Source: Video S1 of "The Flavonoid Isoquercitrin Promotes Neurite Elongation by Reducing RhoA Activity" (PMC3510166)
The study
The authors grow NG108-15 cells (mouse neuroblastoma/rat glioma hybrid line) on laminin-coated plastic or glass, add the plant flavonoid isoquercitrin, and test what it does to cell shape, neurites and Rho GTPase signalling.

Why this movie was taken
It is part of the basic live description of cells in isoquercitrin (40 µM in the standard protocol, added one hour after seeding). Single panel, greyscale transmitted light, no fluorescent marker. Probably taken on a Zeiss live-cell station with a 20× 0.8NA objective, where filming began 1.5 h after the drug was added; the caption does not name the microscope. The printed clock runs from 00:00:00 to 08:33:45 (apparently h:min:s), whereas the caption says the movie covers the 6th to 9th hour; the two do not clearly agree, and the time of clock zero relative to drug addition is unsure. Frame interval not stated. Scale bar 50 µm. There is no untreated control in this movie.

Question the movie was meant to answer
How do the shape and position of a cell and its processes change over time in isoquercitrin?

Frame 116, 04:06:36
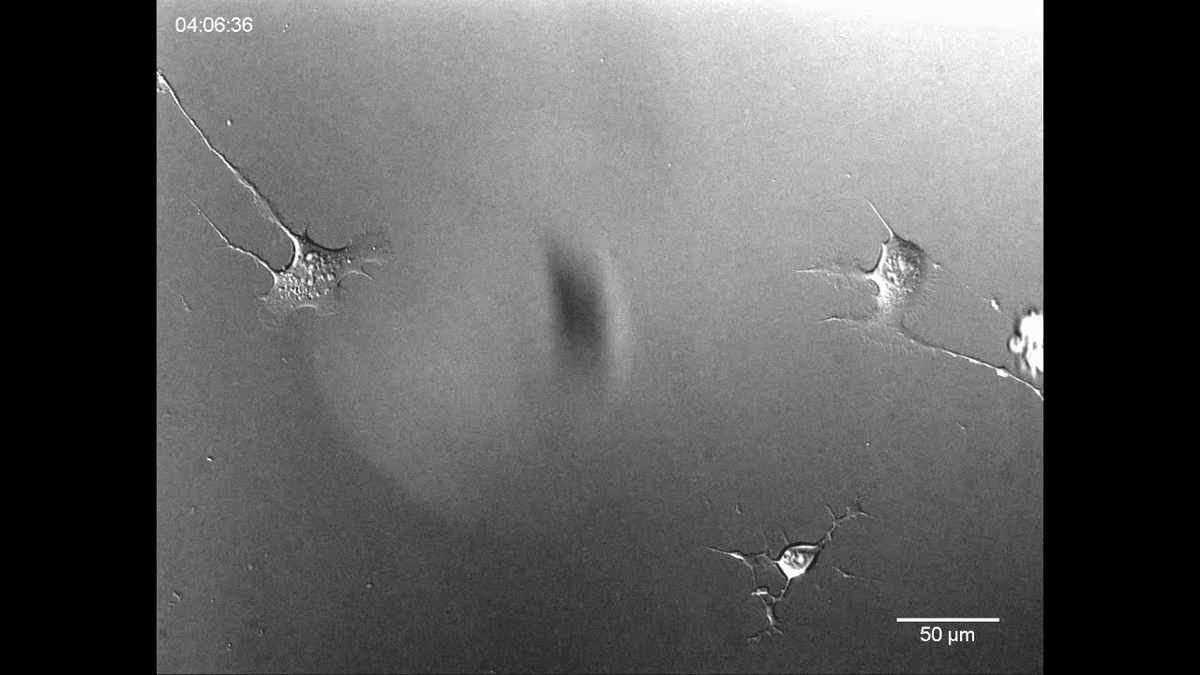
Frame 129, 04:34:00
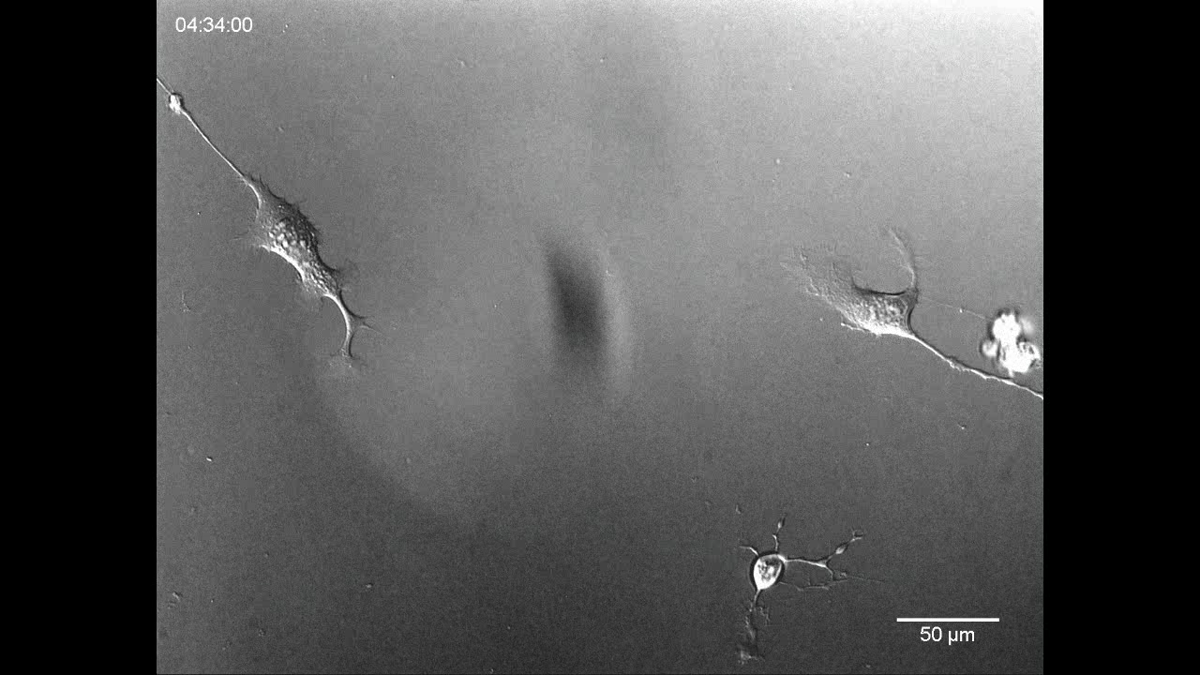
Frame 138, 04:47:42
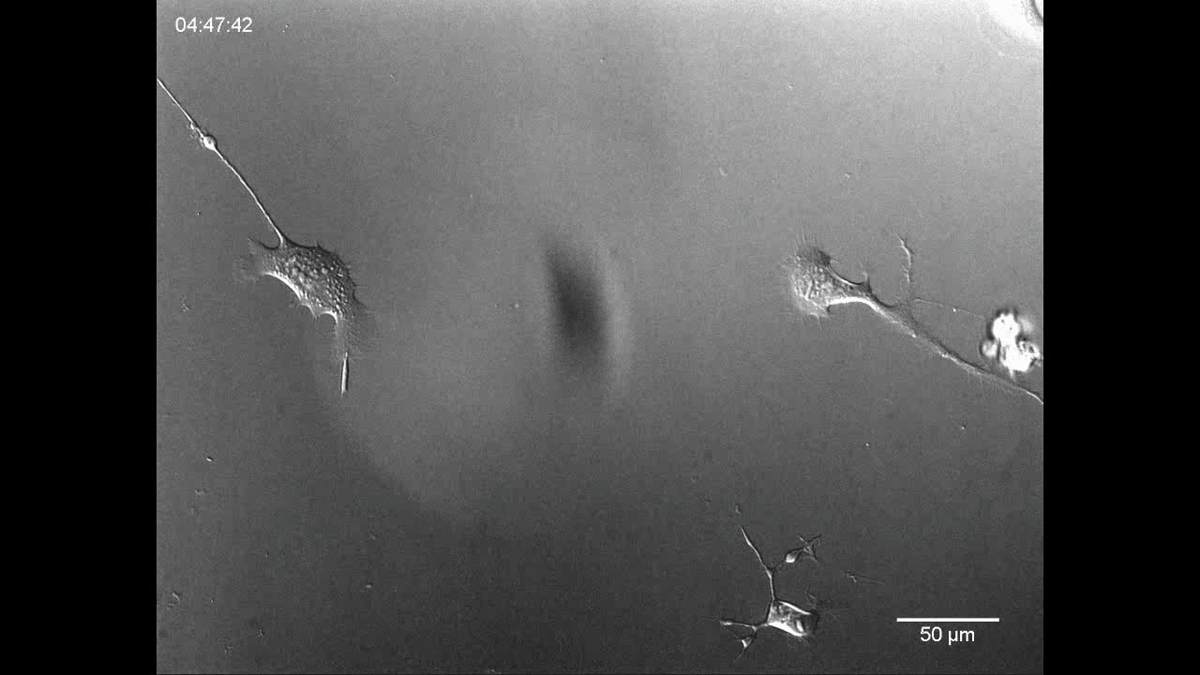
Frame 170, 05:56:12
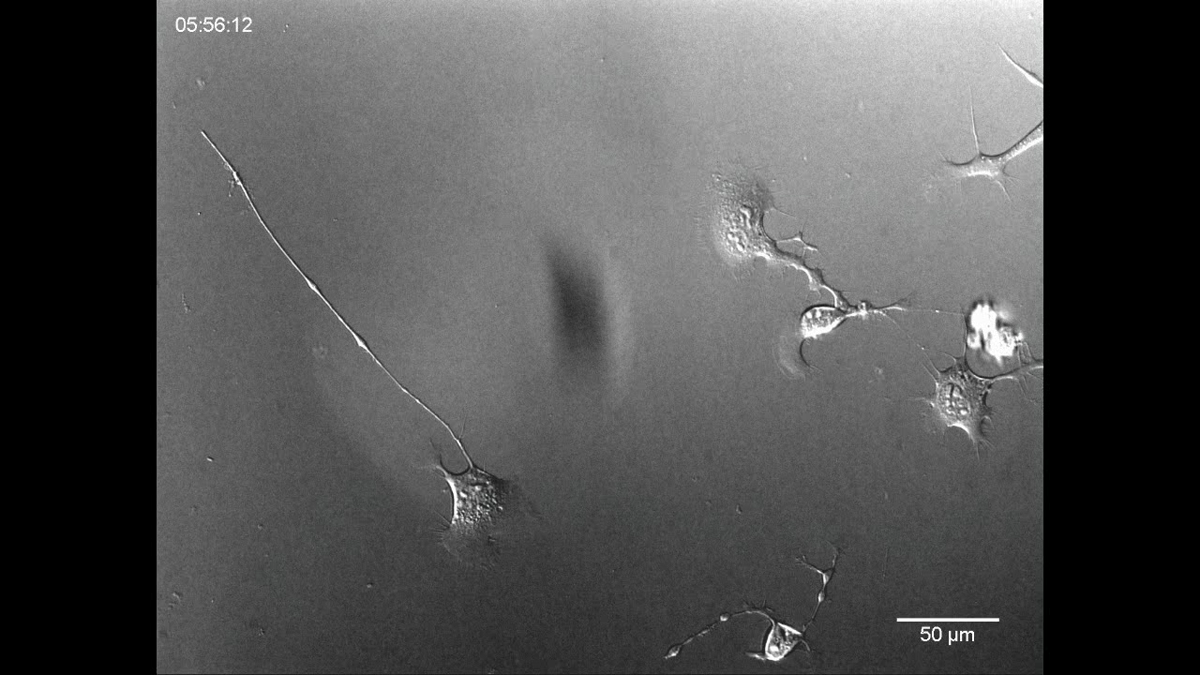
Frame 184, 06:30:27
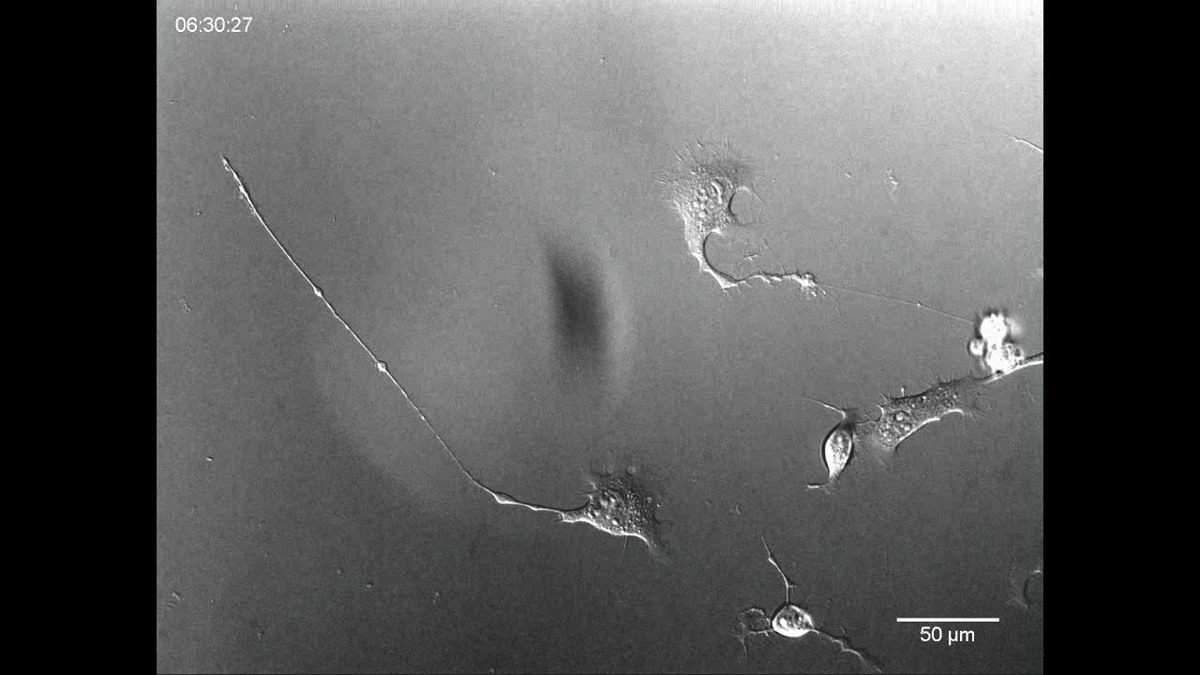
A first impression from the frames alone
A thin intercellular tether lasts for over two hours, and its rupture coincides with renewed retraction of the tail it joins. Seen: after the clump is pulled away at 04:06:36, a beaded thread runs between it and the right-hand cell. A similar thread is visible through 06:37:18, later joining the tail's tip to the clump, usually with one bead. The tail tip slips, then holds from about 06:16. At 06:51:00 the thread has a gap, and the tail end, which has begun to withdraw, retracts about 45 µm by 07:18. Inference: the tail's pause may have depended on tension in the tether as well as laminin adhesion, making a neighbour an anchor. The notes had credited adhesion alone. The order could be reversed: retraction may have broken the thread.

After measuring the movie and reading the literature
Retreating cell tail probably snaps a neighbour thread
In one event, a hair-thin thread joining a crawling cell's tail to a clump of rounded cells snaps while the tail retreats; the tail was already slipping and later held without any thread, so the thread was probably not its necessary anchor, though the timing is too coarse to prove which came first.

This is one event in one movie, and the tests that would settle cause (faster imaging, cutting the thread, labels for membrane and adhesion) cannot be done on it.

A cell on the right of the field crawls away from a clump of bright, rounded cells, trailing a neurite-like tail. The first reader saw a fine thread between them break as the tail withdrew and suggested that a neighbour had helped to anchor the tail.

The thread is real. It stands far above background at all six time points from 06:09 to 06:44; at 06:51 a mid-thread gap has no signal although the piece beside it is sharp. New images come only every 6.85 minutes. A bead and clump-side stub can be followed for about two and a half hours, but the other end changes: cell body, tail shaft, little visible, a passing cell's process, and only from 06:09 the tail tip. The tip tether is seen for about 35 minutes.

The tail did not truly pause. With the thread intact its swollen end slipped about 20 µm, in steps rising from about 3 to 7 µm, a rise only just above reading error. The interval of the break shows 15 µm, and that speed lasts two more images. The bead crept with the tail, then jumped 9 µm towards the clump, so the thread was probably taut.

Two observations argue against a necessary anchor. At 06:51 and 06:57 the retreating end is still joined by a beaded fibre to a fixed spot, where residue remains afterwards; this looks like retraction off a substrate adhesion. And both tails examined without a thread hold: the same tail from 07:18 to 07:52, when it was shorter and perhaps less loaded, and a neighbour's very long one for hours.

The likelier order is that the retreat stretched the thread until it failed. Stretch rose from about 0.16 to 0.62 µm/min (±0.2); nanotubes in another cell line tend to break above 0.5, so this agrees but does not prove it. Against this reading, the sharpest speed change falls in the rupture interval, so released tension may have contributed. A third cell also climbed onto the clump just then and may have broken the thread.

The paper already describes tails that slip and then adhere. Its Figure 1 shows this field without the thread. Four other movies were too coarse to test repetition. What remains new is a small detail: one more thread broken as cells part, here on a migrating cell's tail.

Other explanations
1. The tether carried a meaningful part of the load and its loss sped up the tail (about 15%). For: timing, doubling of speed, bead recoil. Against: slip before rupture; substrate fibres still attached after it; 2 of 2 tails hold untethered. Even then it would be a contributor, not the necessary anchor.
2. A third cell broke the thread (about 15% as main cause). For: a new cell reaches the clump at 6:37-6:44 and covers the thread's clump end by 6:51. Against: the gap is mid-thread, and the clump edge moved only about 3 µm across the break, though the clump was moved off afterwards.
3. Thread slack and stuck to the substrate (about 3%). Against: its line and bead swing with both ends and the bead recoils.
4. Focus, compression or blended-frame artefact (about 2%). Against: the gap persists through frames 195-198 and later, with a clear piece of thread in the same frame.
An earlier argument is withdrawn: fast tail movement at 5:49-6:09 does not count against the tether, because the thread was not then on the tail tip and a passing cell was touching the tail.

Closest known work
NEAREST, opened: PMC9551289. HEK293 tunnelling nanotubes are elastic; load comes from migration of connected cells, and pairs separating faster than 0.5 µm/min tend to lose them. Same: a thin straight thread breaks as its two ends separate. Differs: cell type, thread identity unproven here, no tail readout there. Left as new: only one example, in NG108-15, on the tip of a migration-drawn tail, with bead recoil.
Opened: PMC13237313, review: threads form when touching cells move apart and hover above the substrate; no tail anchoring in the passages read.
Opened: PMC6863396: low rear membrane tension promotes rear retraction via RhoA; makes tension release a plausible trigger, but 3D matrix or durotaxis and no tether.
Opened: PMC8918985: non-adherent followers and bridges load keratocyte leaders; reduced leader speed not significant; cell sheets.
Not opened (search results only): PMC3705140, NG108-15 growth-cone collapse modes; PMC9786993, retraction fibres left behind migrating cells; PMC5674152, retraction fibres that break and shed vesicles.

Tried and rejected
Automatic extreme-tip tracking was not used before rupture because it locked on to the distal fibre at x about 817; bulb positions were read by hand. The first clock crop missed the image area (black) and was repeated. Clump-edge distance was too noisy (±7 px) for a strain curve, so bulb-to-bead length was used, itself with a wide error. Automatic soma centroids were too rough for timing. Fast tail movement at 5:49-6:09 was dropped as evidence because a passing cell confounds it. Other movies were too coarse for a tether comparison.

